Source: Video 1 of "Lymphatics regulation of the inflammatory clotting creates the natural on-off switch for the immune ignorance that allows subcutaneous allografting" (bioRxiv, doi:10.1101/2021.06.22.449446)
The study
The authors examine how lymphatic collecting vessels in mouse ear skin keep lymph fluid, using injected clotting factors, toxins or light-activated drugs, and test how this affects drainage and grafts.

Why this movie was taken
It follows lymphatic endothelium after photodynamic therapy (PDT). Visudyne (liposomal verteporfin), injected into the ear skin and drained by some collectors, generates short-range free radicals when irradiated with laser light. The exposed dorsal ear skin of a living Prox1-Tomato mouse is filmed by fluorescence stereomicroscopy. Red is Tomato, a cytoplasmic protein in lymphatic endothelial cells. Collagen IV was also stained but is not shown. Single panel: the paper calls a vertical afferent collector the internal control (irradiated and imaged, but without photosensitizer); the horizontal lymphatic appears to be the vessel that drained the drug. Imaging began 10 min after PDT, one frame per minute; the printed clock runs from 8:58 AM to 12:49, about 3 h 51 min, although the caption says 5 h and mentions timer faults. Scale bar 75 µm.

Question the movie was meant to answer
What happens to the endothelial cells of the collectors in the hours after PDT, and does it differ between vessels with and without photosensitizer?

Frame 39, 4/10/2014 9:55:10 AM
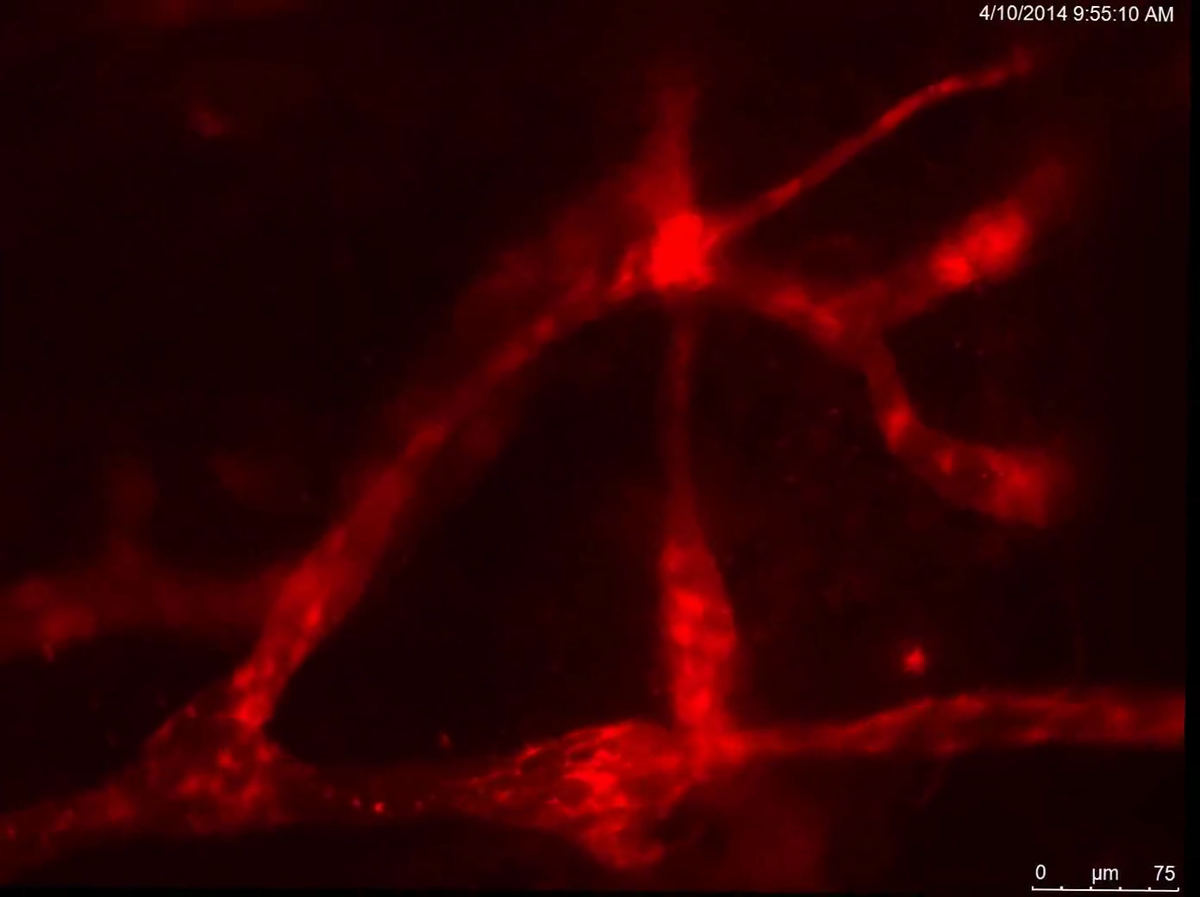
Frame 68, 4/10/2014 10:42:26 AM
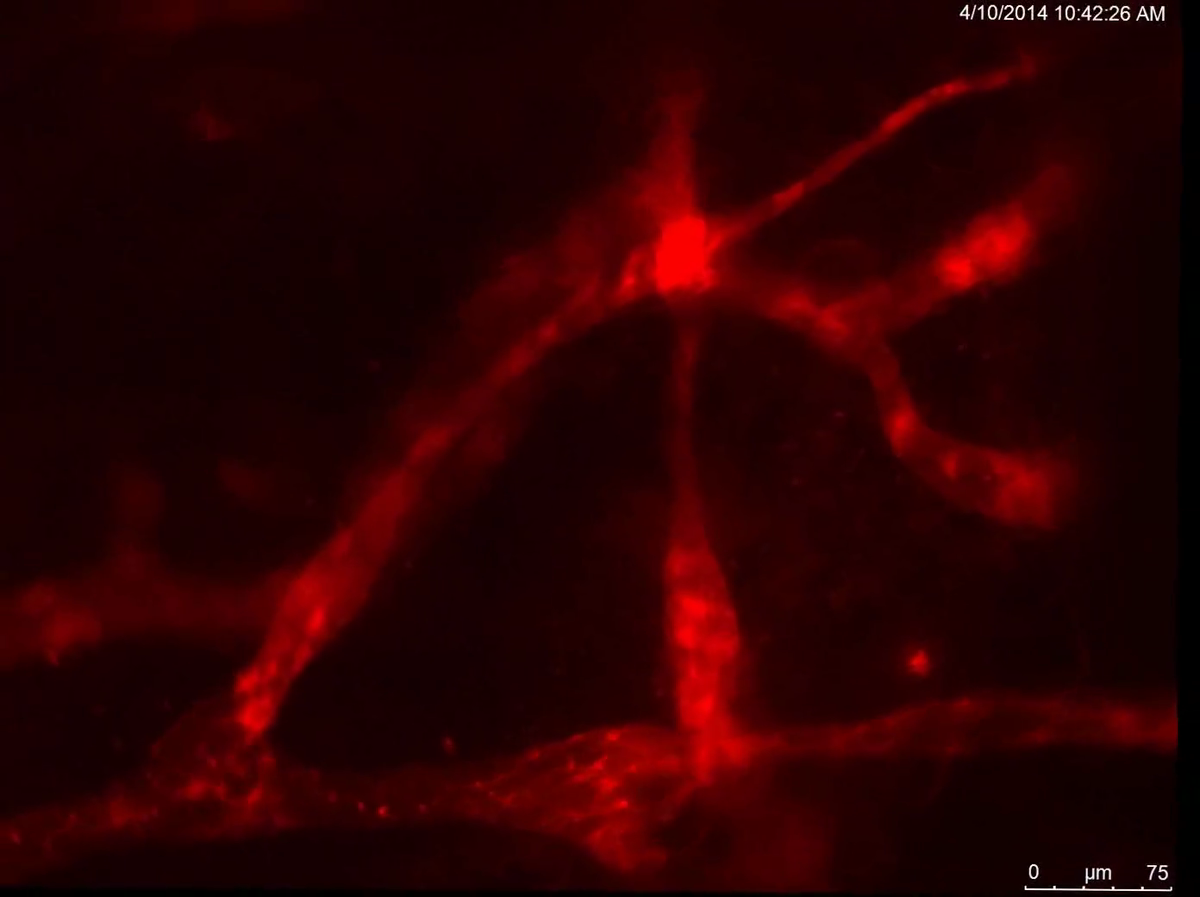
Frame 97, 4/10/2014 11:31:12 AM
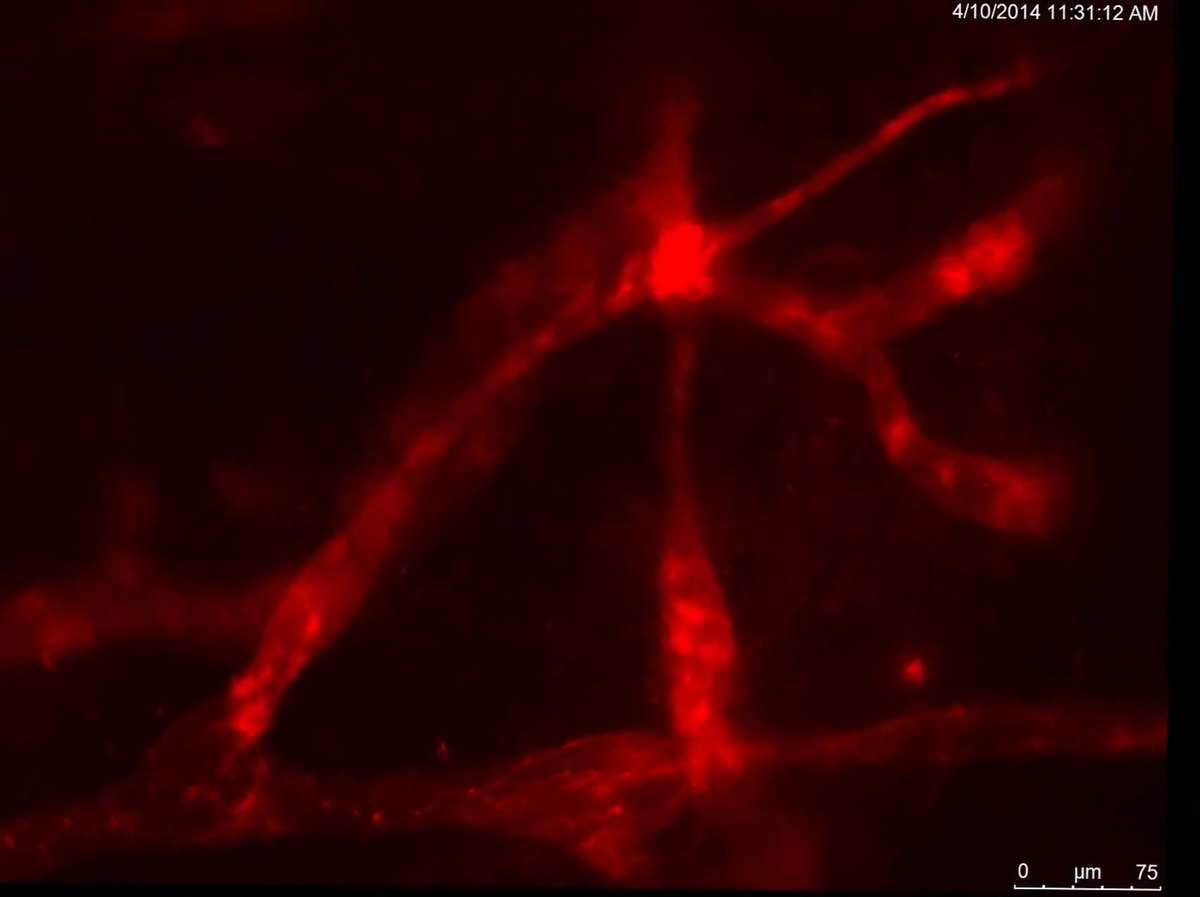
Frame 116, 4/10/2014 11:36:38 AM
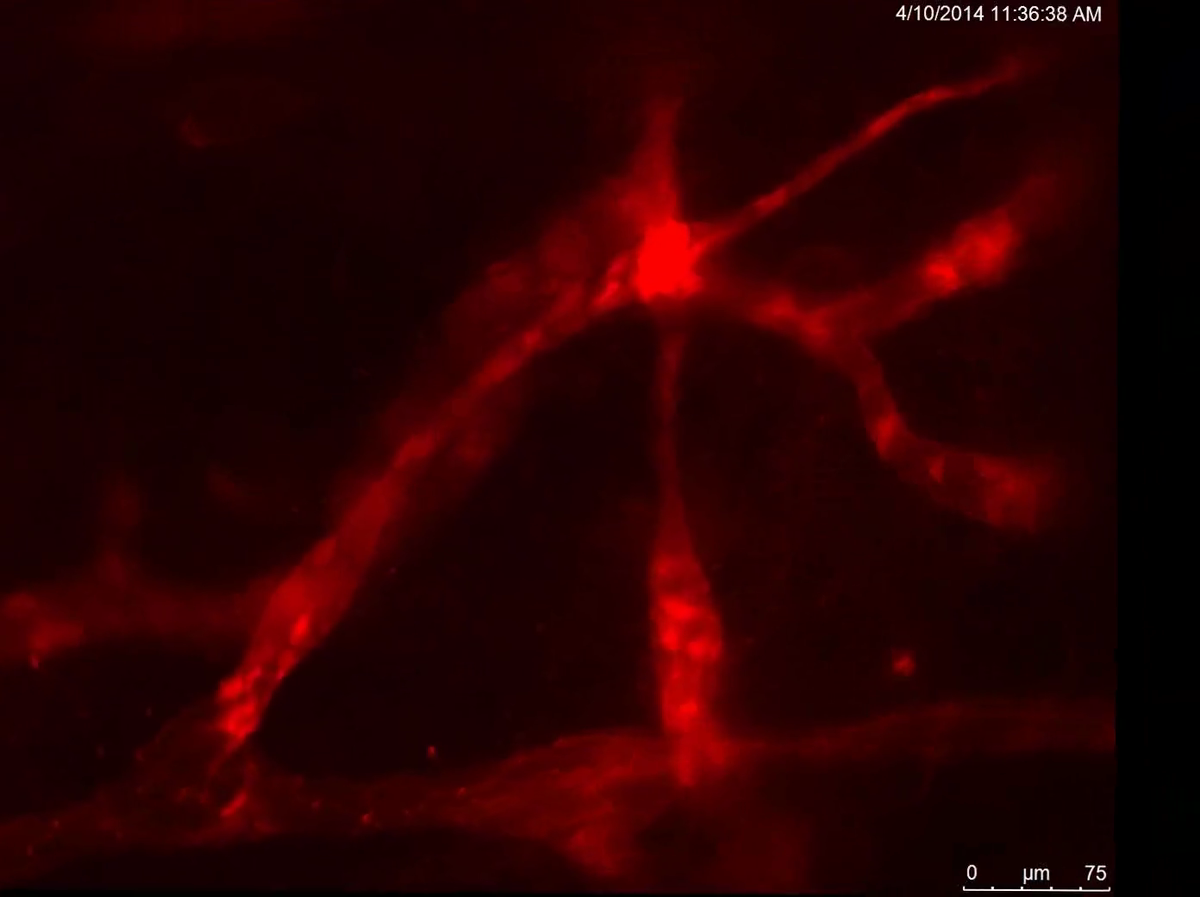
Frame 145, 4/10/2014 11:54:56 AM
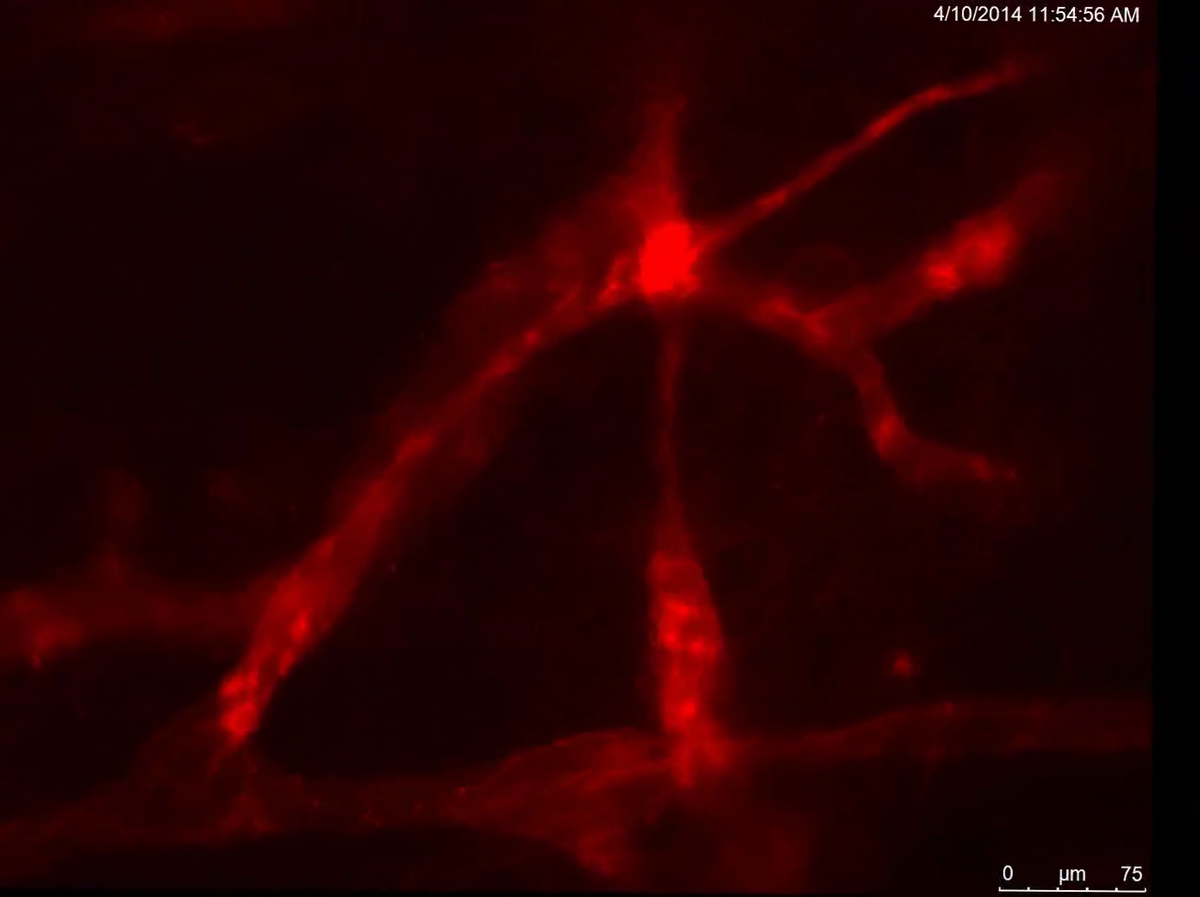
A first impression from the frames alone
Splayed, finger-like lobes at the afferent's base survive within the outline of the dying collector. Seen: as the collector fades, the afferent's base appears as two or three short lobes that cross the upper wall and lie over the collector's width. They stay bright to the end while the lining around them empties. Known: lymphatic valves have leaflets that project downstream into the receiving lumen. Inference: the lobes may be valve leaflets of the afferent. If so, their downstream face should have met drug-carrying lymph, so their survival would mean more than being on the safe side of a valve. They may take up less drug, resist it better, or have been washed by clean afferent lymph. They could instead lie above the collector and never touch its lymph.

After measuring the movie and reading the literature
Surviving side-branch tip crosses a dying lymph vessel
When a light-activated drug kills the lining of a lymph vessel, the forked end of one drug-free side branch stays visible across it in one of two junctions filmed, probably as spared side-branch tissue, but the movie cannot show whether it is a valve or whether it ever met the drug.

A lymphatic collector that drained a light-activated drug loses its cytoplasmic Tomato in this movie, while drug-free side branches keep theirs. The first reader saw finger-like lobes of the vertical branch lying across the dying collector and asked whether they are valve leaflets that survived drugged lymph.

The tests that this idea needs could not be run: there is no depth stack, valve marker, drug image or death dye for this field. What follows is limited to where the signal persists.

The lobes are there, at one of two junctions in one animal. After registration, two limbs form an inverted Y at the branch's base. The left one becomes distinct over frames 22-34 as the saturating collector signal fades. From frame 39 to the end, limb centres keep about 0.7 of their signal, the branch about 0.8 and the right collector 0.38. They dim more than the branch, with a step at frames 97-116, so slow or late death is possible. The left tip's steady brightness suggests uncovering, not growth, but no separate peak is visible there at frame 1.

The left branch also sends two limbs into the collector's sinus. Both are lost, falling below 0.2 of starting signal, half gone at frames 65 and 89, while the stump keeps 0.97. If the structures are comparable, inward projection does not by itself protect.

A focus slip at frame 150 gives a weak hint about depth. The limbs lost sharpness about like the branch, while the adjoining right collector did not (0.74, 0.77, 1.16). But the left limb alone blurred more (0.60), two other collector parts also blurred, and a different blur fit did not match limbs to branch.

The paper prints the feature without remark: Fig. 7A at 160 minutes shows the forked base over the dim collector, with the branches labelled drug-free controls. In Fig. 6, control branches keep VE-cadherin, in one case a valve-like array, near decellularized confluences. Video 3 shows dead nuclei in a treated valve. PMC3978193 reports that non-draining lymphatics connected to treated ones stayed propidium-negative, while valve nuclei in a draining vessel died.

My reading is spared terminal tissue of a drug-free branch, overlapping the collector or forming the rim or valve of its opening, without special resistance (about 0.70, inferred). A leaflet that survived real exposure remains possible (about 0.08). A confocal stack with a leaflet marker, plus a verteporfin image before light, would decide. This is a small new view of known junctional sparing.

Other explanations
Probabilities here are exclusive and complete the 0.70 above.
1. Late or partial death: lobes dimming slowly or not yet dead, about 0.15. FOR: limbs lose about 30% from frame 39 against 20% in the afferent, with a step down at frames 97-116; left-junction ring cells went as late as frame 137. AGAINST: two limbs still stand out at frame 170 and the left limb at 232.
2. Valve cells exposed to drug but intrinsically resistant, about 0.05. AGAINST: left-junction limbs are lost, 2 of 2, if they are comparable structures (untested); dead valve nuclei in Video 3 and PMC3978193.
3. Growth or movement of afferent cells, about 0.05. The left tip's raw signal is steady (159 to 156, frames 1-97), but at frame 1 the row through the tip shows no separate peak at x 700, so presence of the lobe at the start is likely, not shown.
4. Display or overlap artefact, about 0.05: it survives registration and is visible in Fig. 7A.
Within the 0.70, the rim-or-valve form has for it the inverted Y, valves known at such junctions (PMC3978193) and a valve-like VE-cadherin array in a Ctrl branch of Fig. 6; no leaflet marker here.

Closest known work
Nearest: PMC3978193 (opened), same group, lymphatic PDT in mouse ear. Non-draining lymphatics directly connected to verteporfin-draining vessels stayed propidium-negative; nuclei in the valve of a draining vessel were necrotic. Same: sparing at junctions with treated vessels. Left as new: the time-lapse view of one forked afferent base outlasting the collector signal under it, and loss of inward limbs at the second junction.
PMC12648505 (opened): valves at capillary/precollector intersections in mouse skin; no injury.
PMC12584878 (opened): upstream and downstream leaflet cells in human skin; no PDT.
PMC4388455 (Prox1-Cre-tdTomato reporter) and PMC10915029 (valve development): seen as search openings only, not opened.
Six searches returned no report of leaflet survival after phototoxic collector killing.

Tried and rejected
First registration failed on an argument, rerun. The correlation-based blur fit (limbs 8.5 px, afferent 4.0, collector parts 3-5.5) was replaced by a sharpness ratio calibrated per region; both are reported because they disagree on whether limbs and afferent blurred equally. Right-notch contrast was too small and noisy (0-17 grey levels) to time the right limb. Limb-centre brightness before frame 30 is unusable through saturation. Tip position against the wall is too blurred to settle inside or outside. Collagen IV in Fig. 7A shows no resolvable wall at the base.

